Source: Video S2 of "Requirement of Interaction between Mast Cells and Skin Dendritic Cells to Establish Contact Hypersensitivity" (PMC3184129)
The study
The authors use mice in which mast cells can be depleted conditionally, together with co-cultures of mouse bone marrow-derived mast cells (BMMCs) and bone marrow-derived dendritic cells (BMDCs), to test what mast cells do in contact hypersensitivity and whether the two cell types affect each other.

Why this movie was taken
It is a calcium imaging test of living cells mixed on a glass coverslip at about 30°C. BMMCs are loaded with Quest Fluo-8 AM (green, brighter when intracellular calcium rises). BMDCs, stimulated beforehand for 1 h with LPS (100 ng/ml) and CCL21 (50 ng/ml), are labelled with TMRE (red). The caption calls the red cells BMMCs, but the text says BMDCs. Fluorescence is shown over the transmission image, in a single panel. Video S1 is the companion with non-stimulated BMDCs. Images were recorded every 10 s; the text gives 1200 s of monitoring, but the file repeats many frames, so the time per file frame is uncertain. No scale is given.

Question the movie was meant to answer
In the presence of stimulated dendritic cells, does calcium in the mast cells change or stay steady over time, and is there any relation to contact between the cells?

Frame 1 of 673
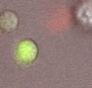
Two immune cells that meet in the skin share this coverslip: bone marrow-derived mast cells and dendritic cells already matured with LPS and CCL21. Mast cells are packed with granules of mediators, and cytosolic calcium is a central trigger for their release. In classical activation, receptor signalling empties the endoplasmic reticulum store, and plasma-membrane channels then open to sustain the rise. Fluo-8 reports that calcium, while TMRE accumulates in energized mitochondria and marks the dendritic cells. The experiment asks whether a stimulated dendritic cell can raise mast cell calcium, and whether that requires touch.

At the start, the mast cells differ: one rounded cell has strong Fluo-8 signal, while a similar rounded neighbour is barely above background. The bright cell may already have raised calcium, but Fluo-8 is a single-wavelength dye, so heavier loading could look the same; only its course over time can separate these. The TMRE signal is diffuse, suggesting a dendritic cell out of focus or spread thin. It lies beside a large, granular cell, which could be its source or a separate, unlabelled cell. A clear gap separates the bright mast cell from both, so its signal at this moment is not explained by any visible contact, though earlier contact or soluble factors remain possible.

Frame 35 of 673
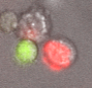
The first dendritic cell has docked against the bright mast cell and stayed there, while a second, more strongly TMRE-labelled one has come in and now sits just across a narrow gap. The first carries weaker TMRE, on its mast cell-facing side, and also lies against the dim mast cell. The difference in TMRE could reflect mitochondrial potential, mitochondrial mass or loading. Both arrived rounded while the mast cells stayed put, so they were probably settling or drifting rather than crawling; once docked, the first held its place and only shifted slightly, which suggests adhesion.

Neither mast cell answers with a clear calcium change: Fluo-8 stays high in one and low in the other. Contact alone has therefore not triggered a release of stored calcium large enough to show here, though an already high signal could hide a small rise.

The earlier diffuse TMRE probably belonged to the granular cell, displaced because it moved between channel exposures.

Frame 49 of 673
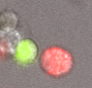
The bright mast cell's calcium now starts to rise while a dendritic cell is against it. Its Fluo-8 is about a fifth stronger than at any earlier moment, and nearly half the cell reaches the display maximum, so the true rise is probably larger. It comes a few images after the weakly TMRE-labelled dendritic cell first docked, and as that cell shifts to a new side, so a response to touch is possible but one coincidence cannot show it. The dim mast cell stays low despite apparent contact with the same dendritic cell, so touch does not raise calcium in every cell, unless that one carries too little dye to report it.

The weakly labelled dendritic cell has moved from one side of the bright mast cell to another, passing under the dim one, so its contact is looser than the adhesion I suggested earlier. It covered about a mast cell diameter within one recording interval. Dendritic cells on flat surfaces average about 2 to 6 µm per minute [PMC10110959], so a step this long in 10 s or so fits rolling or drift better than crawling. The strongly labelled dendritic cell moved less, probably because it had already settled across its narrow gap. Its TMRE now fills its outline, so the earlier offset was probably movement between channel exposures.

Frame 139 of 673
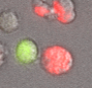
Calcium in the bright mast cell completes its first clear transient. The rise that began under contact reaches a peak in the next image, when Fluo-8 fills almost the whole cell, and the weakly labelled dendritic cell has by then pulled off. The signal falls over the next three images and levels off somewhat below its starting strength, though still far above the dim mast cell. Bleaching or dye leakage could explain the lower final level but not the rise, and steady TMRE in the neighbouring dendritic cell argues against a general loss of focus. The fall fits pumps clearing calcium from the cytosol as release or entry subsides.

The rise starts with touch and the fall follows separation, which is the order expected if contact drove it, but a single episode could also be a chance overlap with spontaneous signalling. The strongly labelled dendritic cell stayed across its gap throughout, so its proximity did not sustain the peak. A TMRE-labelled cluster, probably more dendritic cells, is approaching but has not touched either mast cell.

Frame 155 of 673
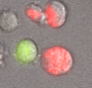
The mast cells hold their calcium steady while two dendritic cells approach. The bright mast cell keeps about the same Fluo-8 signal and the dim one stays low, so the earlier fall has given way to a plateau and no second rise has begun. Calcium removal probably now balances leak and entry, although dye load still prevents reading the level itself.

The dendritic pair moves toward the dim mast cell with its members joined, which points to adhesion between them. Both cover a little under half a mast cell diameter in one recording interval, in the direction earlier free cells travelled, and neither shows a leading edge. Drift or rolling in the medium therefore seems likelier than crawling, with the strongly labelled dendritic cell held still by its attachment to the glass. In the larger partner, TMRE stays within the side facing its companion. Movement between exposures could contribute, but mitochondria may really be gathered there, with the nucleus taking up the rest.

A fine thread now appears in the narrow gap between the bright mast cell and the strongly labelled dendritic cell, perhaps a thin process joining them. Neither partner of the pair touches a mast cell yet.

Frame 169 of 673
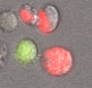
The joined dendritic cells keep advancing and have nearly reached the dim mast cell, yet neither mast cell's calcium responds. The smaller dendritic cell now has only a sliver of space between it and the dim mast cell, whose Fluo-8 stays low, while the bright mast cell holds its plateau. Approach to within a narrow gap is therefore not enough to evoke a visible rise, although a dim cell carrying little dye could hide one. The fine thread between the bright mast cell and the strongly labelled dendritic cell is still there, so if it is a real bridge, it too leaves calcium steady so far.

The two partners travel the same distance in the same direction, again close to half a mast cell diameter in one recording interval. That fits an adherent pair being carried or rolling together better than two crawling cells. The material joining them has changed shape and now looks lobed, probably from protrusions or blebs at the junction. In both partners TMRE lies toward the direction of travel. Exposure delay could shift that signal, but would not by itself confine it to part of each cell, so uneven mitochondrial placement, with the nucleus excluding them elsewhere, is now more likely.

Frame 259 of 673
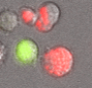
The bright mast cell's calcium is rising again, and this time it builds slowly. Its Fluo-8 holds the plateau for the first few images, then climbs a little in each one before a larger step at the end. Bleaching or leakage cannot raise the signal, and steady TMRE in the strongly labelled dendritic cell argues against a general focus or illumination change. A slow ramp before a faster rise fits gradual leak or entry that then recruits store release, though the dye cannot separate these. No dendritic cell body docks on this mast cell beforehand. The fine thread toward the strongly labelled neighbour seems to fold back onto the mast cell before the climb begins, and an out-of-focus body drifts past only after it has started, so neither is an obvious trigger. Soluble signals or spontaneous oscillation are also possible.

The smaller dendritic partner reaches the dim mast cell, their outlines meeting for several images before a gap reopens, and the dim cell's Fluo-8 stays low throughout. It then rounds up, while the larger partner becomes indented and extends a lobe beside it, probably through cortical actin remodelling. TMRE remains confined to part of the larger cell without net travel, strengthening the case for uneven mitochondria, and finally splits into two bands as the cell reshapes.

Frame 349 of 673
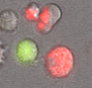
The bright mast cell completes a second calcium transient: Fluo-8 climbs to a peak held for two images, falls over the next two, and then stays level near the plateau it had before the rise. Two rise-and-fall episodes suggest repeated calcium signalling rather than one response to a passing dendritic cell. Probably, calcium is released from the endoplasmic reticulum or enters through the plasma membrane, then pumps clear it. No dendritic cell body docks during the peak, so direct touch is not required for this one unless fine processes go unseen. Soluble factors or intrinsic oscillation remain possible, and the strongly labelled dendritic cell stays close, its gap only slightly wider afterwards.

The dim mast cell stays low as the smaller dendritic cell draws back from it and swings around its larger partner. That partner's waist deepens, probably by cortical contraction, and TMRE splits into two clusters, one per lobe. A faint TMRE-positive bridge at the junction suggests the pair remains attached.

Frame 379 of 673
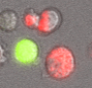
The bright mast cell launches a third calcium rise soon after clearing the second. Its Fluo-8 climbs in steps until almost the whole cell is intensely bright, while TMRE in the strongly labelled dendritic cell and the dim mast cell's low signal stay much the same, arguing against a focus or illumination artefact. This return strengthens the case for repetitive signalling: stores probably refill between episodes, then release again, perhaps with plasma-membrane entry. No dendritic cell body touches it during the rise. The strongly labelled neighbour remains across its gap, and the dendritic pair shifts closer without docking. A faint fringe on the mast cell's side facing that neighbour could be a fine protrusion, but no bridge is resolved. Soluble signals or intrinsic oscillation therefore remain possible.

The larger dendritic partner loses its waist and rounds up, and its two TMRE clusters merge into one band facing its companion. Its lobing was thus reversible, consistent with relaxed cortical tension. The clear region opposite is probably nucleus, displacing mitochondria.

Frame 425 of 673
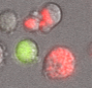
The bright mast cell clears its third calcium rise. Fluo-8 is only slightly lower at first, then drops sharply and keeps falling more slowly, ending well above the dim mast cell's signal. A high phase followed by rapid decay fits release or entry shutting off while pumps return calcium to stores and export it, so a third full transient strengthens the case for oscillation. The smaller dendritic cell moves nearer during the decline without docking, and the strongly labelled one keeps its TMRE while spreading a TMRE-poor margin. Close dendritic cells therefore do not hold calcium high, though soluble factors could still set the rhythm.

The mast cell's fringe now looks like a small rounded protrusion, perhaps a bleb, with no visible bridge.

The larger dendritic partner pinches again and pushes out a lobe largely free of TMRE, while its mitochondrial band bends and partly divides at the waist. Its earlier rounding was thus temporary, probably part of repeated cortical contraction and relaxation.

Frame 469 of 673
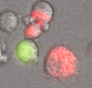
The bright mast cell appears to regain dendritic cell contact, for the first time since its first calcium rise, but no calcium response is visible yet. Its Fluo-8 slowed to a plateau after the third transient and stays there, perhaps slightly lower, as the smaller dendritic partner comes up against it and their outlines meet. The contact forms only at the end of the interval, so a delayed response remains possible. The second and third peaks came without such docking, so any later rise could simply be the next cycle.

The dendritic pair lingers, then quickly pivots as a unit, carrying the smaller partner onto the mast cell while the strongly labelled dendritic cell barely moves. The larger partner's lobe tightens into a round, TMRE-poor bleb, probably because cortical contraction drives cytoplasm through a weak spot. Its TMRE now runs through a narrow neck toward the smaller partner. That may be mitochondria squeezed through the constriction, and the "pair" could even be one deeply pinched cell rather than two adherent ones.

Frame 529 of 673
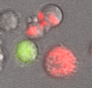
The bright mast cell keeps its calcium at the plateau although the smaller dendritic partner stays against it, or within a sliver of it, throughout. Its Fluo-8 does not measurably change. Sustained contact has therefore not set off a prompt rise, but the wait since the third peak is still shorter than the one between the first and second, so a delayed response or simply the next cycle remains open. Stores may still be refilling, or the touch may be too loose to signal. The dim mast cell also stays low.

The larger dendritic partner takes back its bleb: the round lobe shrinks, then merges into the cell's flank, probably as new cortical actin forms beneath the membrane and contracts. Its TMRE-labelled mitochondria briefly rejoin as one mass, then separate into clusters on opposite sides and at the neck, as the body swings outward while the smaller partner holds its place. TMRE remains strong in the separated clusters, so the remodelling mitochondria appear to stay energized. TMRE still spans the neck, leaving one pinched cell or two adherent cells possible.

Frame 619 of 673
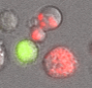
The bright mast cell fires a fourth calcium transient, this time with the smaller dendritic partner against it or within a sliver of it. Its Fluo-8 first holds at the plateau, edges up in one image, jumps in the next until the whole cell is intensely bright, then falls part-way and is still raised at the end. Store release, probably joined by calcium entry, would give the rise, with pumps now clearing it. Causation by touch is unproven: the rise starts seven images after contact began, and two earlier peaks occurred without docking. The wait since the third peak equals the one between the first and second, and is twice that between the second and third. The new contact therefore neither clearly hastened nor delayed the cycle. The dim mast cell stays low.

During the decline, the smaller partner rounds up and slides along the mast cell, so the transient neither arrests nor releases it. The TMRE-positive neck narrows as their outlines separate more clearly, favouring two adherent cells, though a deeply pinched single cell is still possible.

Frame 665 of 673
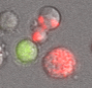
The bright mast cell completes its fourth calcium transient while the smaller dendritic partner stays beside it. Its Fluo-8 falls steeply first, then eases to about a tenth below its earlier plateau, the lowest level of the movie but still well above the dim mast cell. Pumps are probably returning calcium to the stores and exporting it as release or entry shuts off, and some dye loss could add to the lower floor. TMRE in the strongly labelled dendritic cell stays steady, so a focus change does not explain the drop. The smaller partner shifts slightly away, then back into apparent contact, so touch neither holds calcium high nor starts another rise here. Across the movie, calcium in this mast cell clearly changes. Its first rise began under contact and its fourth with a dendritic cell alongside, but two others came with no dendritic cell body touching, so contact is not required. Intrinsic cycling or soluble signals remain possible.

In the larger partner, TMRE-labelled mitochondria gather toward the junction, leaving a clear dome opposite. The neck broadens again with faint TMRE across it, which weakens my recent preference for two adherent cells over one pinched cell.

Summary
Mast cells use cytosolic calcium to control mediator release; classically, store release is followed by plasma-membrane entry, and pumps then clear it. Here one mast cell cycles its Fluo-8 signal while dendritic cells move around it. The file holds 46 distinct images, each repeated for about 15 frames; at the stated 10 s per image it covers about 450 s, so it is probably only part of the 1200 s recording. Times below assume this. A weakly TMRE-labelled dendritic cell touches the mast cell from frame 5 (10 s). The first calcium rise begins at frame 49 (40 s) while they are in contact, peaks at 65 (50 s) as that cell leaves, and clears by about 109 (80 s). A second transient builds slowly from 215 (150 s), peaks at 275 (190 s) and clears by 319 (220 s). A third runs through 365–425 (250–290 s, peak 260 s) and a fourth through 575–649 (390–440 s, peak 400 s). A TMRE-labelled pair, or one deeply pinched cell, drifts in, apparently touches a second, dim mast cell around 185–229 (130–160 s), and meets the bright one by 469 (320 s), staying there or nearly so while repeatedly changing shape. A strongly labelled dendritic cell stays nearby and later spreads. The dim mast cell never responds, despite two apparent contacts.

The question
The movie answers this partly. Calcium changes in the bright mast cell: it makes four transients, with a lower signal after each. The peaks saturate the display, so their true heights cannot be compared. Bleaching explains no rise, and steady neighbouring TMRE argues against lost focus. Contact and peaks overlap only in part: the first rise begins under contact, the second and third come without a docked cell body, and the fourth starts about 70 s after the pair arrives. A fine thread spans the gap to the strongly labelled dendritic cell around 155–185, but seems to fold back before the second rise. Touch is therefore not required, though it may promote a rise. In Video S1, with non-stimulated dendritic cells, the mast cell makes one modest transient before any dendritic cell is in view and another after a long docking: two clear ones in 80 images, against four in 46 here. That fits some spontaneous signalling with more activity near stimulated dendritic cells, but with essentially one responsive cell per movie it proves neither.

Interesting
1. The peaks are spaced by about 140, 70 and 140 s. Repeated calcium spikes are typical of mast cells under stimulation: antigen drives sustained oscillations in a mast cell line [PMC4133723], and compound 48/80 drives unsynchronized ones in BMMCs [PMC7156601]. Here the drive could be store refilling, intrinsic oscillation, touch or soluble input. I am confident of repetition, but not of cause; ratiometric imaging of mast cells alone, with conditioned medium or with store or entry blockers, would separate these.

2. The larger dendritic partner pinches, blebs and retracts, while TMRE repeatedly spans its neck (frames 349, 469, 665). This could be one contracting cell or two joined cells, perhaps sharing mitochondria. The reshaping is clear; mitochondrial sharing is speculative. A membrane dye with three-dimensional imaging would settle cell number, differently labelled mitochondria would test transfer, and myosin inhibition would test contraction.

3. Dendritic cells arrive quickly and rounded, crossing from about half to a whole mast cell diameter per image, then stop. Bone marrow-derived dendritic cells on flat surfaces average about 2 to 6 µm per minute [PMC10110959], so arrival is probably drift or rolling, and the meetings are chance encounters rather than chemotaxis. The movement is clear, but without a scale its speed is only approximate; labelled beads in the same medium would test for flow.

